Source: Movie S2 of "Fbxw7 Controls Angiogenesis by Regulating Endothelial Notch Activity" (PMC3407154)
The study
The authors remove or reduce Fbxw7, part of a complex that marks proteins such as active Notch for degradation, in mouse retinal endothelium, cultured human endothelial cells and zebrafish embryos, and examine the blood vessels.

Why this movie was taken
It follows the intersegmental vessels (ISVs), which grow from the dorsal aorta in the embryonic trunk, in a live Tg(kdrl:EGFP)s843 zebrafish embryo. EGFP marks endothelial cells, shown here in white on black. The embryo was injected at the one- to two-cell stage with a translation-blocking fbxw7 morpholino (ATG MO; the label reads 3.34 ng fbw7 MO). A separate movie shows a control-morpholino embryo. Single panel, confocal time-lapse, embryo mounted in agarose with tricaine. The printed label gives 19.5 to 34 hours post fertilization (hpf), whereas the caption says 19 to 42 hpf. There are 52 frames; frame interval and scale are not given.

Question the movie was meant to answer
How do the intersegmental vessels behave over this period in an embryo injected with the fbxw7 morpholino, and how far do they grow?

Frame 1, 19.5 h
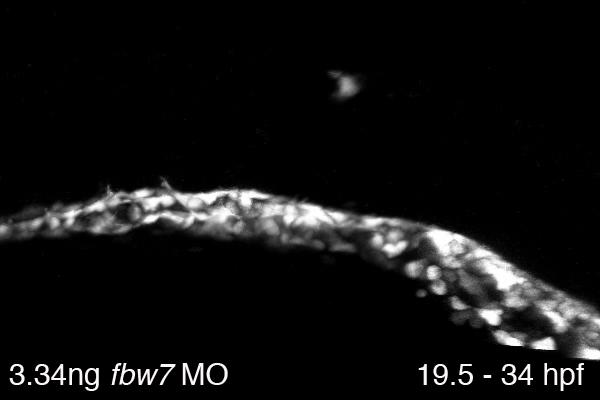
The system is the embryo's first trunk vasculature, whose endothelial cells are reported by kdrl-driven EGFP. Angioblasts assemble into the axial vessels beneath the notochord, the dorsal aorta and cardinal vein. Normally, from about 20 hpf, Vegf from the somites induces selected aortic cells to become tip cells, which extend filopodia and climb along the somite boundaries, followed by stalk cells. Near the dorsal neural tube they branch and join into the dorsal longitudinal vessel, by about 30 to 32 hpf (PMC8412281). Notch signalling, triggered by Dll4 on neighbouring cells, limits how many cells take the tip role. Because Fbxw7 marks active Notch for degradation, its knockdown should prolong Notch signalling and might restrain sprouting; the movie tests how far ISVs get.

At 19.5 hpf the axial cord has assembled, but no ISV has formed. Only a couple of short, thin protrusions rise from its dorsal edge along the narrower stretch, probably the first filopodia of prospective tip cells. At the broader end, probably toward the tail, many cells are still rounded and loosely packed ventrally, suggesting less mature vessel or blood-forming tissue. One isolated EGFP-positive cell lies far dorsally, unconnected to the cord and of uncertain identity. The control-morpholino embryo, labelled with the same starting age, already carries four or five short sprouts, so this embryo may start slightly behind; a difference in staging or trunk level could explain that as well as the morpholino.

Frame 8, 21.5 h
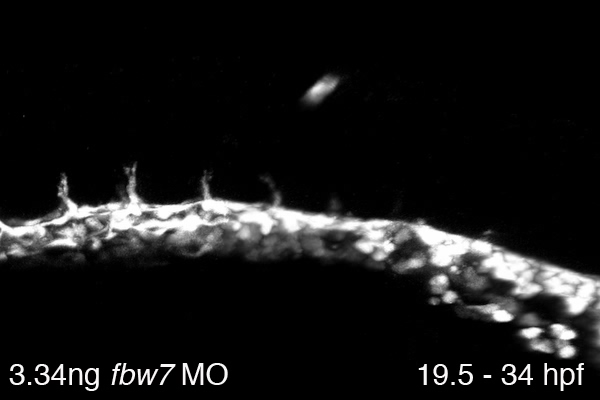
Sprouting has begun: at regular intervals along the dorsal aorta, endothelial cells have taken the tip role and are climbing dorsally. The two earliest protrusions lengthened into slender sprouts of about equal height above the aorta, the second with a forked, probably filopodial tip. A third and fourth appeared by about 20.1 hpf, then a fainter fifth. This order supports the head-to-tail orientation suggested earlier, since ISVs normally start anteriorly as somites mature. The spacing is consistent with one sprout per somite boundary, where repulsive semaphorin-plexin signalling from somites is known to confine them in normal embryos.

So the fbxw7 morpholino has not blocked tip-cell selection or sprout initiation here. If Notch activity is raised, some aortic cells still respond to Vegf; its effect might instead fall on later extension or stalk-cell supply. Toward the tail, only tiny protrusions have emerged and rounded ventral cells persist. The isolated dorsal cell has become elongated but remains unconnected.

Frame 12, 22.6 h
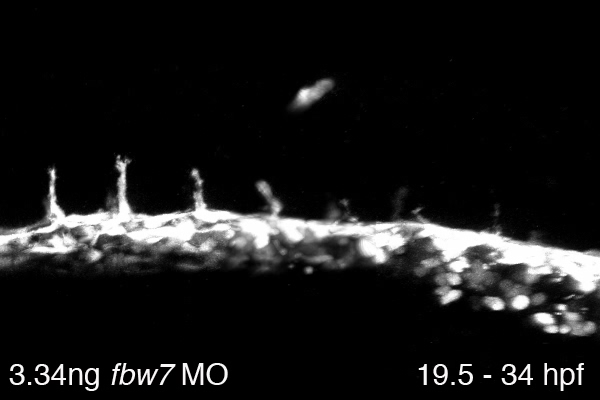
Sprout initiation spreads toward the tail while the older ISVs keep climbing, so tip-cell selection continues despite the morpholino. The two most anterior sprouts lengthen by roughly a third to a half, while the third comes close to doubling; all remain slender and unbranched, and the second has a ragged, probably filopodial tip. The fourth at least doubles in height and acquires a brighter, blunt end, as if the tip cell's body has moved out of the aorta behind its first protrusions. Farther tailward, a thin new sprout rises from a low bump between about 21.8 and 22.3 hpf, extending the head-to-tail sequence.

Around the fifth and sixth positions, a fainter sprout stands beside a sharper, shorter one. These are probably the left and right members of a segmental pair, one lying out of focus, rather than excess tip cells.

The tips remain far from the level of the isolated dorsal cell. The tallest sprouts here and in the control-morpholino embryo have about the same height for their segment spacing at this age, roughly 0.8 of a segment, so extension is not yet visibly slowed. Rounded ventral cells still persist toward the tail.

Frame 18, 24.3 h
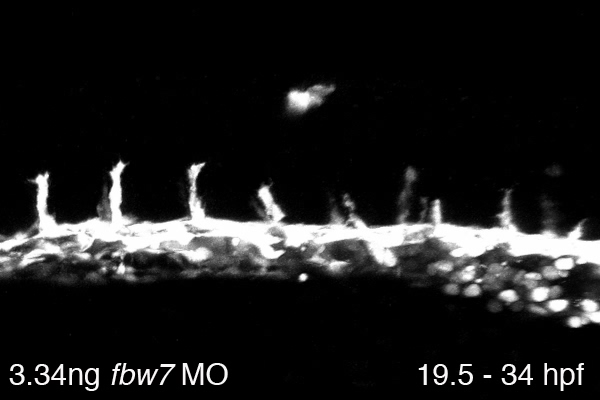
The older ISVs have shifted from lengthening to thickening, while sprouting continues tailward. The first two anterior sprouts gain little height above the aorta over almost two hours but become broader and brighter, probably as endothelial cell bodies move up behind the tip. The third catches up, and the second and third end in sideways-spread, probably filopodial tips at similar heights. In normal embryos, ISV tips often pause near the horizontal myoseptum, so this could be that pause or a morpholino effect; the myoseptum is not visible here. The fourth barely lengthens, so growth varies between segments.

Tailward, a stubby sprout forms around 23.2 hpf, the thin one beyond it thickens and then extends, and another emerges still farther back. A fainter neighbour climbs to roughly the height of the anterior sprouts. A second faint process now lies between it and the sharp sprout, making the simple left-right pairing proposed earlier less certain there. The dorsal cell becomes more compact at one end but stays isolated.

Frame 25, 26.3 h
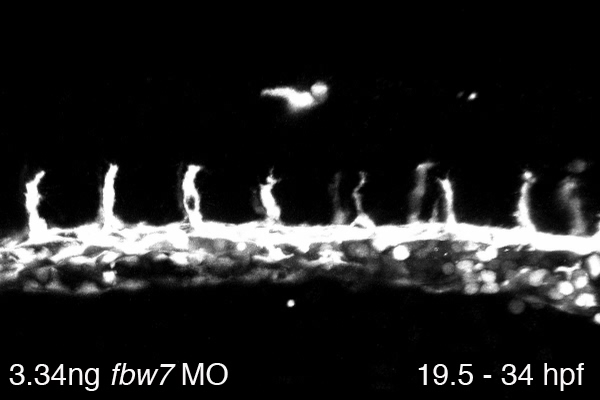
The younger ISVs are catching up with the older ones, and nearly all now stand at a similar height. The three anterior sprouts gain almost nothing in two hours, while the fourth, the thread-like fifth and the shorter tailward sprouts climb almost level with them. The tallest sharp tailward sprout grows quickly until about 25.5 hpf, spreads side processes, probably filopodia, around its tip, then slows. In the control-morpholino embryo several later ISVs stand at about this level too, which fits a normal pause near the myoseptum. Its two most anterior ISVs, however, have already climbed about one and a half to two times as high, so the anterior sprouts here now look held back. Prolonged Notch activity could do this, but is not reported by EGFP.

A dark gap opens in the lower third sprout and persists from about 25.8 hpf. It may be a local lumen, or a space between two cells. Faint-beside-sharp sprouts now recur at several positions, as they do in the control, strengthening the left-right pair reading. Wider spacing between ISVs probably reflects trunk elongation.

The isolated dorsal cell extends a process headward, with a rounded lobe or second cell behind, and remains unconnected. From about 24.6 hpf a tiny EGFP-positive fragment, later with a fainter one beside it, lies farther tailward at the same dorsal level; its source is not seen.

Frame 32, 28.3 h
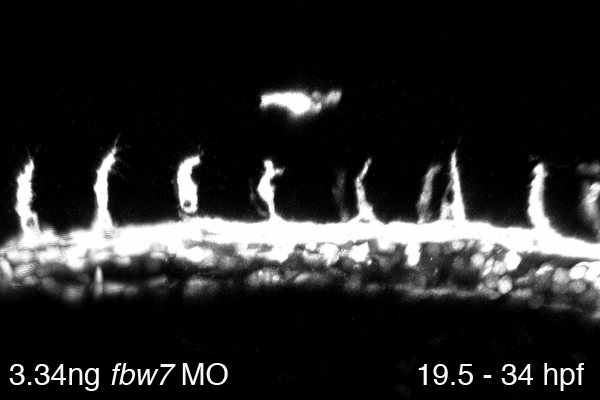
Most ISVs resume a slow climb, but none has reached the dorsal level where neighbouring vessels join. The first, second and the sharp tailward sprout of the close pair gain roughly a fifth to a half in height and end in fine filopodia, so their tip cells remain active; the fourth, fifth and most tailward sprouts gain roughly a fifth to a third. The third barely lengthens, and the fainter neighbour beside the sharp sprout gains nothing. This is slow extension rather than arrest. By this age the two or three most anterior segments of the control-morpholino embryo have a vessel well over a segment tall, about one and a half times the tallest here, whereas its later ISVs are little taller than these. The shortfall is therefore clearest in the older sprouts. It fits excess Notch activity restraining tip cells, but mounting or temperature could also delay growth.

The third sprout's gap now lies near its base, where only a narrow neck joins the aorta, perhaps because cell bodies moved up without enough stalk cells following. The faint process beside the sharp sprout converges on it, making a two-footed base; it is probably part of that sprout, not a separate left-right partner.

Rounded ventral cells persist tailward, and the dorsal cell remains unconnected.

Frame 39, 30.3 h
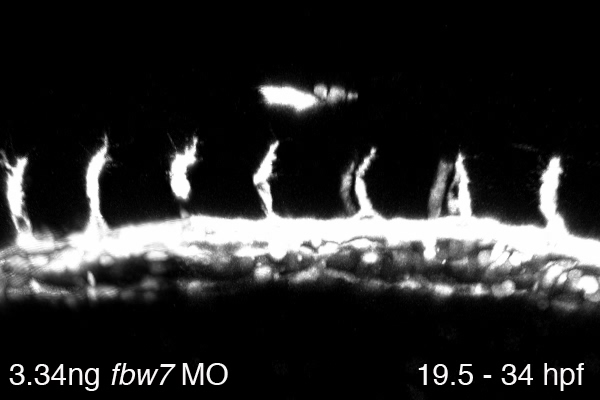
The ISVs creep upward unevenly while the axial vessels beneath them keep remodelling. The third and fourth sprouts gain roughly a quarter in height, the second about a sixth, and the fifth and most tailward about a tenth, but the first and the sharp tailward sprout of the close pair gain nothing. Fine filopodia persist, with a burst along the most tailward sprout around 29.2 to 29.7 hpf, so the tip cells explore without advancing much. In the control-morpholino embryo several ISVs have by now climbed about one and a half times as high or more, and the tallest is spreading along the dorsal level; here none has. This strengthens the case for impaired extension, though general delay remains possible.

The third sprout's gap shrinks and is gone by about 30.0 hpf, making a stable lumen less likely. Its cell body has pulled upward, leaving a faint thread to the aorta, which suggests poor stalk-cell supply.

Ventrally, rounded cells thin out, elongated cells appear and dark spaces open above a clearer lower wall, probably the forming cardinal vein. Vessel development therefore has not simply stopped. The isolated dorsal cell's tailward end becomes a chain of rounded lobes or cells, still unconnected.

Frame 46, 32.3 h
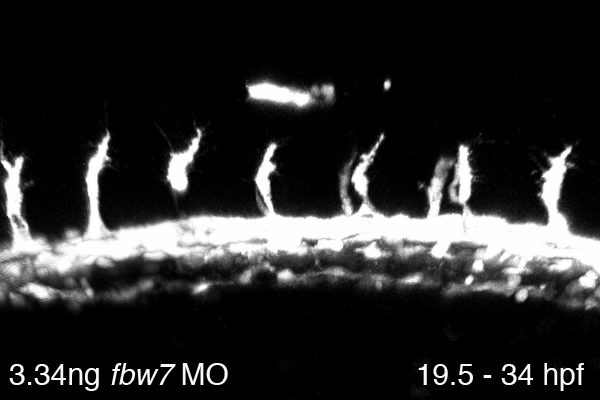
The tip cells keep probing, but the ISVs still barely advance. The fifth and most tailward sprouts gain roughly a fifth or less in height, the second and third gain slightly, and the first and fourth hardly change. From about 31.4 hpf, the most tailward tip sharpens and sends a long filopodium dorsally; the second and third also carry long filopodia by 32.3 hpf. Exploration without matching cell-body advance fits restrained migration, possibly through prolonged Notch activity, though general delay is not excluded.

The third sprout's thread to the aorta fades almost from view, and from about 31.4 hpf the sharp sprout of the close pair also narrows to a neck at its base. Poor stalk-cell supply may therefore affect more than one segment. A faint beaded strand between the two most tailward tips may be filopodial, but no dorsal vessel has formed.

The isolated dorsal cell sheds the small outermost lobe of its rounded chain: it separates by about 30.9 hpf and moves tailward, while the larger lobes stay attached. This suggests shed fragments, perhaps from a dying cell, although the main body remains bright and elongated.

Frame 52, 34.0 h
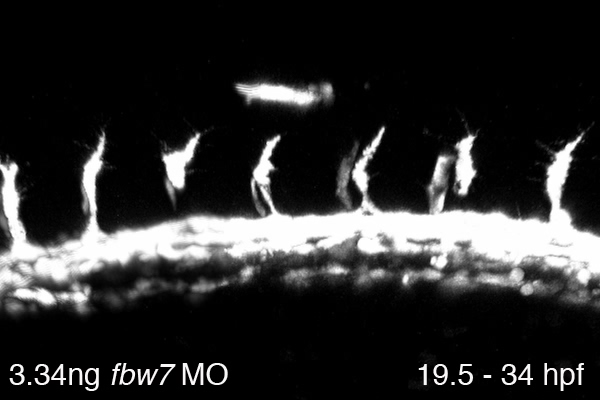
At least one ISV comes apart from its parent vessel. The tip cell of the sharp sprout in the close pair stays bright while its neck thins, breaks at about 33.1 to 33.4 hpf and leaves a small stub on the aorta that is gone by 33.7 hpf. It then sends a long filopodium dorsally, so it is still exploring. The third sprout similarly ends in a tapering tail with no visible link to the aorta. This strengthens the idea of poor stalk-cell supply, although a connection too thin or out of focus could escape detection. In the control-morpholino embryo some ISV bases also thin, but the sharply focused ones keep a visible link.

The fourth, the most tailward and the detached ISV gain roughly a tenth in height, partly as extended tips; the others hardly advance. By 34 hpf, most segments of the control embryo have a vessel that has reached the dorsal level, spread sideways and begun to join its neighbours. Here the tips reach only about 55 to 75% of that height and no dorsal vessel has formed. Sprouts start and probe but fall short, consistent with excess Notch activity, which this movie does not measure.

Ventrally, two bright rounded cells creep headward too slowly to be swept by brisk flow. The dorsal fragment fades almost away, while its parent cell persists.

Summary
Trunk ISVs form when Vegf induces selected dorsal aorta cells to become tip cells. These climb between somites with stalk cells behind, and normally join dorsally by about 30 to 32 hpf (PMC8412281). Notch limits tip-cell behaviour, and Fbxw7 marks active Notch for degradation.

In this morphant, EGFP-labelled endothelial cells had assembled the axial cord by 19.5 hpf, with only short protrusions on its dorsal edge. By 22.6 hpf, sprouts had risen at regular intervals, starting anteriorly and spreading tailward, the tallest matching those of the control-morpholino embryo. By 26.3 hpf, most stood at a similar, modest height, while the control's anterior ISVs had moved ahead. Growth was then slow and uneven: over almost eight hours the sprouts gained roughly a quarter to four-fifths in height, so this was slow extension with long pauses rather than complete arrest. Tips still carried filopodia at 34 hpf. Two sprouts lost their visible links to the aorta, one between about 33.1 and 33.7 hpf. Ventrally, packed rounded cells gave way to elongated cells and dark spaces, probably the forming vein.

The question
The ISVs start in order, extend slowly and stop short. By 34 hpf their tips lie below the isolated dorsal cell, they have not joined their neighbours, and no dorsal longitudinal vessel is visible. They stand roughly 0.8 to 1.1 segment widths above the aorta. In the control embryo most segments have a vessel about 1.4 to 1.6 segment widths tall that has reached the dorsal level, spread and begun to join others. The 22.6 h frame shows that initiation is intact, 26.3 h the shared level at which the control's leaders pull away, and 30.3 and 34.0 h the continued shortfall.

The movie answers clearly how the ISVs behave and, beside the control, that they reach only about 55 to 75% of the height of the control's tall vessels. Absolute lengths cannot be given without a scale, and the caption's later hours are missing. The control also has some lagging members of left-right pairs, so the contrast is in how many segments arrive. The control's sprouts were slightly ahead at 19.5 h, but the tallest sprouts matched at 22.6 h, which makes a late start alone an unlikely cause. One embryo of each kind cannot exclude general slowing or morpholino toxicity, and Notch is not measured.

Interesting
First, tip cells separate from the aorta, which could mean too few stalk cells follow or junctions fail. I am fairly confident for the close-pair sprout and less so for the third, since a very thin link could be missed. Some control bases thin too, but its sharply focused ISVs keep a visible link. Nuclear and junction reporters, with deeper stacks, would test this.

Second, slow tips keep long filopodia. High Notch activity within tip cells usually reduces filopodia, so the defect may lie in stalk cells or forward movement, or Notch may be raised only modestly. Stunted ISVs with persistent filopodia also occur in sema3fb mutants, through altered Vegf signalling (PMC8412281), so this appearance is not specific to Notch. The filopodia are clear, but the interpretation is speculative. A Notch reporter, mosaic knockdown and timed Notch inhibition would help, with fbxw7 mutants or mRNA rescue to check specificity.

Third, an isolated dorsal EGFP-positive cell elongates, sheds a small outer lobe by about 30.9 hpf and persists unconnected; no such cell is seen in the control view. It could be a misplaced angioblast or a non-endothelial cell expressing the reporter, possibly a phagocyte carrying debris. Its identity is uncertain; lineage tracing, a second endothelial marker, a macrophage reporter and more control embryos would resolve it.

